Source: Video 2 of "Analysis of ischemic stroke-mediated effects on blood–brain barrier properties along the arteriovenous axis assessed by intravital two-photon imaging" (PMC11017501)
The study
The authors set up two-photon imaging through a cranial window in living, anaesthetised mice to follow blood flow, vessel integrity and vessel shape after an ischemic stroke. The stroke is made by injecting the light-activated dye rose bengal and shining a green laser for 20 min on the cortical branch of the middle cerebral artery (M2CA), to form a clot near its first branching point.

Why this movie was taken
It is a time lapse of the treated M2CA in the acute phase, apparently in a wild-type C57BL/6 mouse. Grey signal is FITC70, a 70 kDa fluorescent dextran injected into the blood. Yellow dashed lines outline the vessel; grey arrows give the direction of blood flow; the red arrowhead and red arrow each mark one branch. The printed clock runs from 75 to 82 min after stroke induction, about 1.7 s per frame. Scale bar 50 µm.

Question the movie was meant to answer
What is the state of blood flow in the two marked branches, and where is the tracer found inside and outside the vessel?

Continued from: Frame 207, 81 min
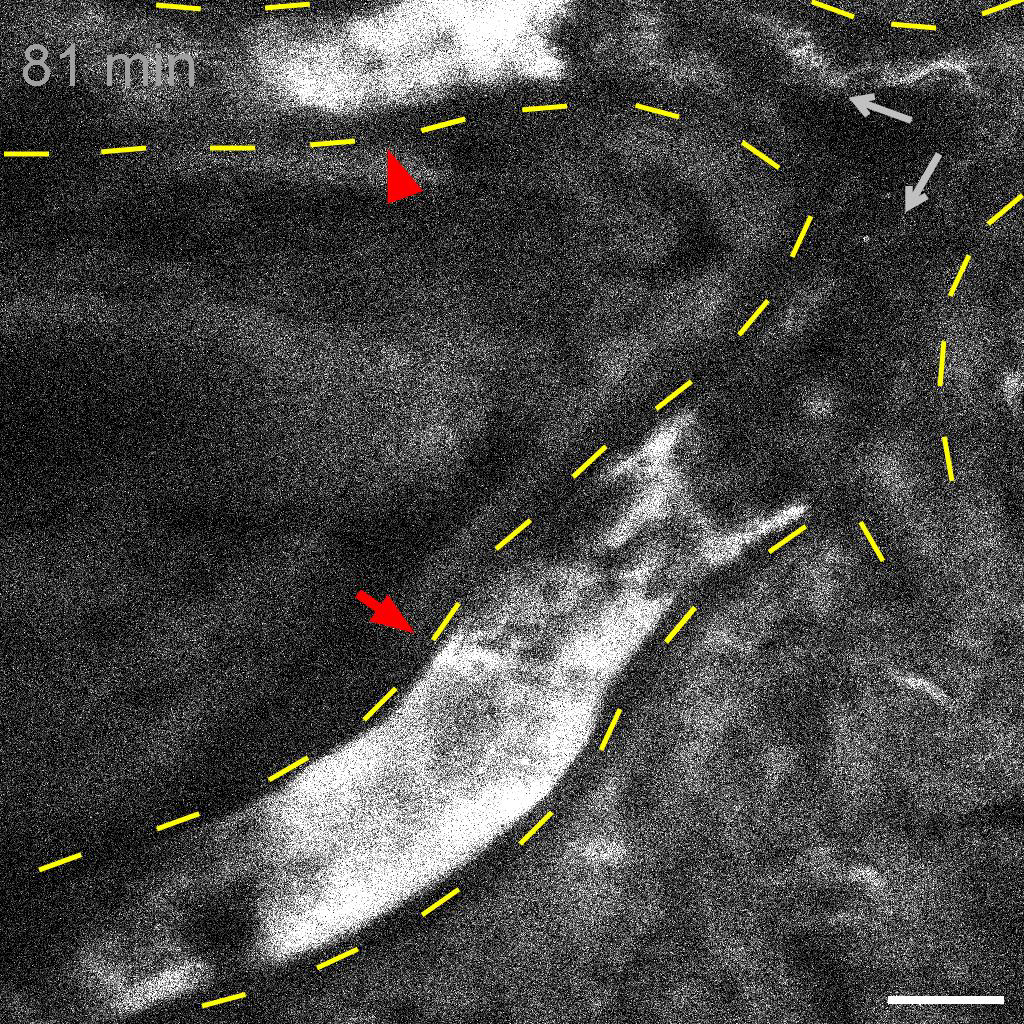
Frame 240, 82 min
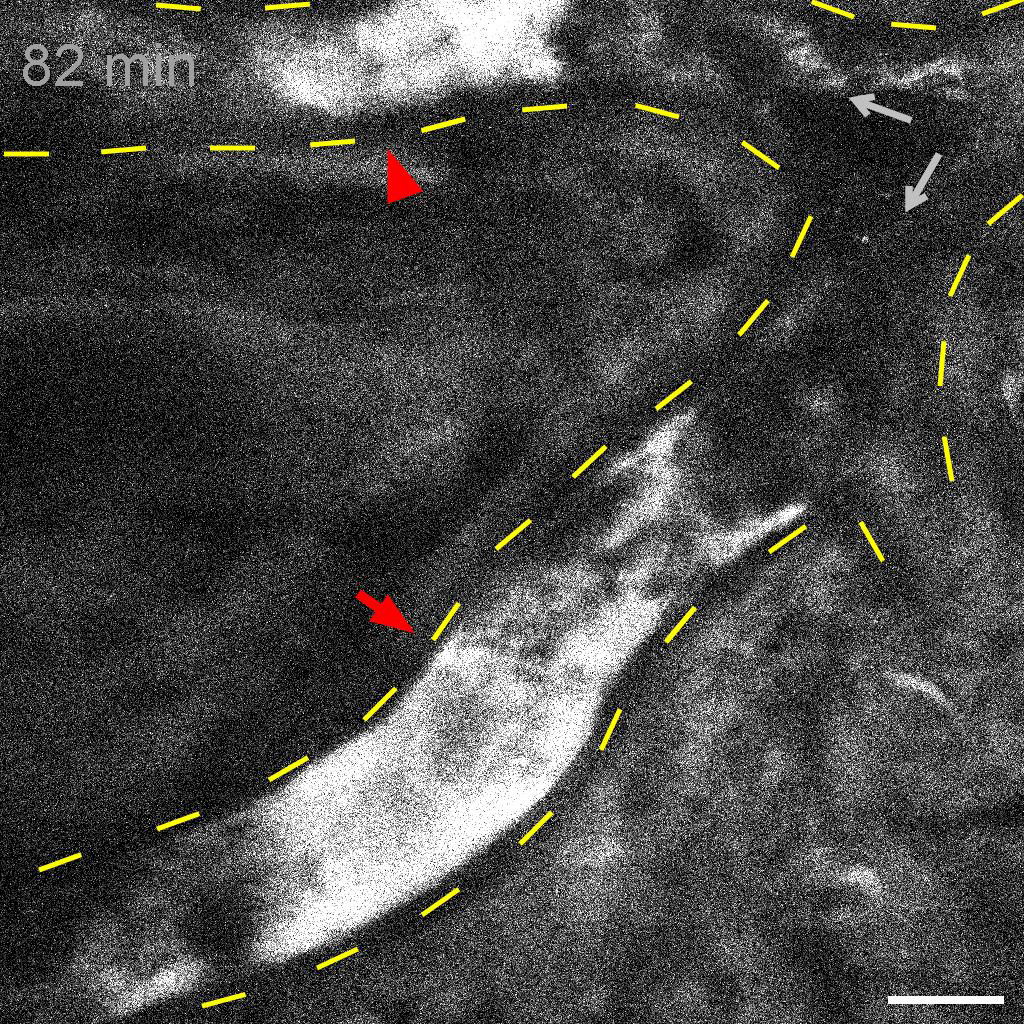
The arrow-marked branch remains occluded, with its plasma still creeping downstream at up to about 0.5 µm/s, now harder to follow because the lumen has become more uniform. The cell-rich disc stays at the bend, while the plasma seam beside it loses its crisp edge as dark clusters shift around it. Beside the clot, the pocket that has been paling stays pale. The sliver's side prong and the tracer-poor wedge on the inner wall also persist, the wedge now hardly growing. The plug therefore remains in place while plasma occupies a few clefts at its edge, with no channel opened across it. Some tracer appears in the dark region downstream, consistent with creeping plasma reaching it.

In the arrowhead branch, cells shift behind the same fork-side edge, while the plasma pool shortens at its downstream end. The small side branch keeps tracer only near the fork. Neither main branch has shown normal through-flow since 75 min. A diffuse tissue patch between the branches brightens, then dims, which does not fit steady dextran build-up; earlier or very slow leakage cannot be excluded.

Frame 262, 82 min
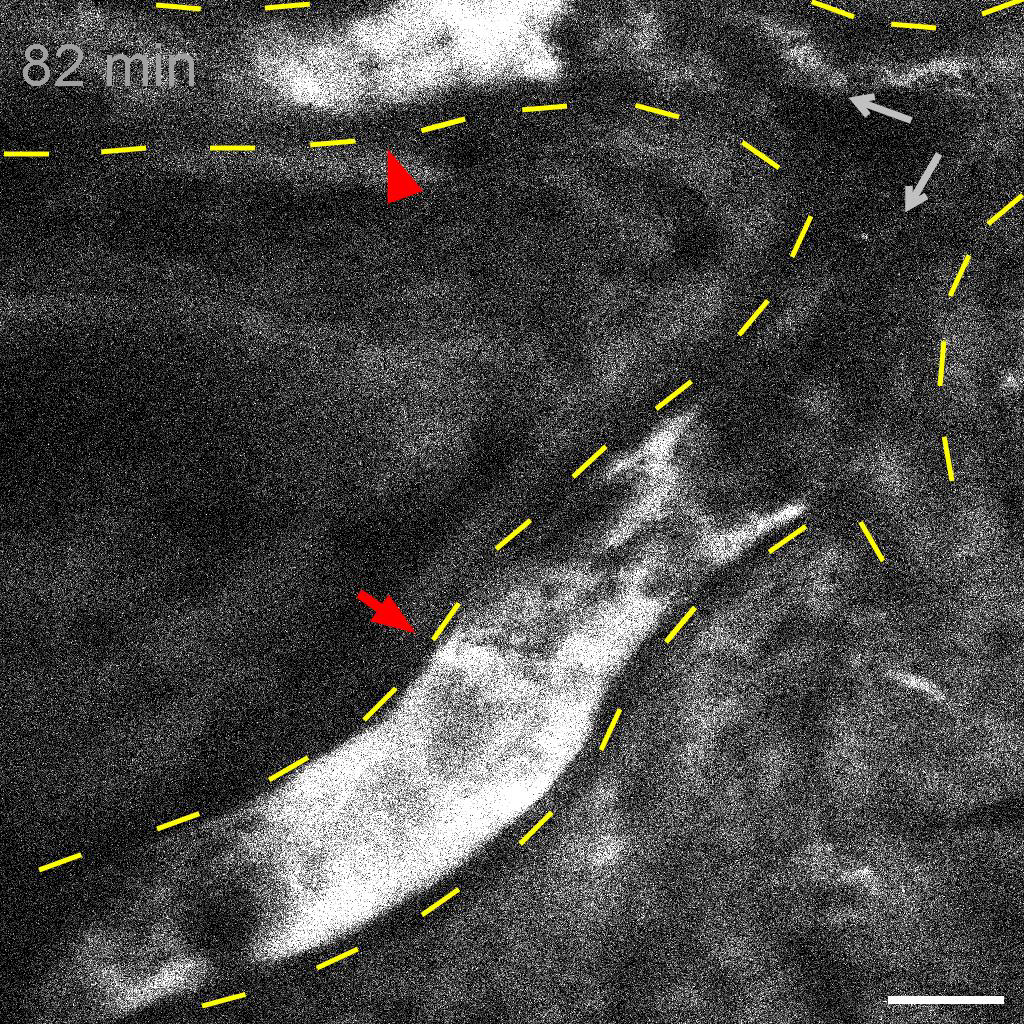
The arrow-marked branch stays occluded for this last half minute, with plasma still creeping downstream at about 0.4 µm/s. The cell-rich disc at the bend regains a clearer plasma rim on its clot-facing side, while dark clusters in the seam shift. Beside the clot, the pale pocket, the sliver's side prong and the tracer-poor wedge along the inner wall show little further change, so no channel has opened through the plug.

The dark mass at the fork, the downstream dark region and the fork-side plasma edge in the arrowhead branch all persist, so neither branch shows useful reperfusion. FITC70 beyond the plug may have been trapped there when flow stopped, but its movement away from the fork suggests that some plasma still seeps past the clot. In patients, forward flow beyond a clot is taken as a sign of clot permeability and backward flow as a sign of collaterals [PMC8795216]. The inlet is not seen here, so this remains a guess. The tissue between the branches dims slightly and no tracer front leaves either wall. In other stroke models, barrier leakage can develop over hours, so this short record does not show that the endothelium is intact.

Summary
This M2CA fork should carry fast arterial blood into two branches, with tight-junctioned endothelium holding FITC70 in plasma. Instead, from 75 to 82 min, a tracer-poor mass, probably platelet-fibrin clot, fills much of the fork. Blood beyond it is nearly, but not completely, stalled. In the arrow-marked branch, plasma streaks creep away from the clot throughout, at about 0.6-0.8 µm/s early and 0.3-0.5 µm/s later. They pass a cell-rich disc that stays at the bend, and brighter plasma crossing its edge explains why its outline faded near 78 min and returned at 79 min. Motion away from the fork fits slow seepage through or around the clot.

The edges of the occlusion also change. A tracer-poor wedge along the inner wall beside the clot grows from about 150-200 to 520 µm², mostly between 77 and 81 min, and the adjoining tracer sliver gains a side prong at 80-81 min. A small side branch at the fork loses tracer, from about 65 to 20 µm of filled length. The plasma's downstream edge advances roughly 12 µm, and the lumen becomes brighter and more uniform. The arrowhead branch keeps its sharp edge toward the fork while its plasma pool fades and shortens downstream.

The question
The movie answers this partly. Neither branch carries normal flow: abrupt plasma edges at the clot and cell patterns traceable from frame to frame rule it out. The arrow-marked branch retains a forward creep below 1 µm/s, thousands of times slower than the millimetres per second or more of a healthy artery. In the arrowhead branch, cells rearrange slowly in mixed directions without clear through-flow. Motion in the brightest plasma and above or below the plane was not measurable. Inside, tracer fills plasma beyond the clot, thin clefts beside it and, at first, a small side branch, but is sparse in the fork. Outside, faint, patchy signal is already present at 75 min, and no spreading front appears. The vessel shifts sideways by a few micrometres, enough to alter the signal next to its walls, so slow or earlier leakage cannot be excluded and wall integrity remains unresolved.

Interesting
1. Plasma creeps downstream beyond an apparently complete plug. That it moves is well supported; its source is not, because no directed motion is resolved beside the clot. Seepage past the clot is the likeliest cause, since collaterals would be expected to drive flow toward it [PMC8795216]; relaxation of the trapped column is possible. A second-colour dextran injected after occlusion should appear first at the clot face if plasma seeps through.

2. The tracer-poor wedge grows along the inner wall as the sliver beside it branches. Clot or packed cells may be spreading, or the clot may be retracting and opening clefts. The change is clear, its cause uncertain, because focus shifts near 79 min. Z-stacks with labelled platelets, fibrin and red cells would separate these.

3. The cell-rich disc stays at the bend while plasma passes it. This favours a wall-held or cohesive red-cell aggregate, or a small secondary thrombus, over a circulating eddy. Its persistence is fairly certain, its identity is not. Volumetric imaging with red-cell, platelet and fibrin labels would identify it.

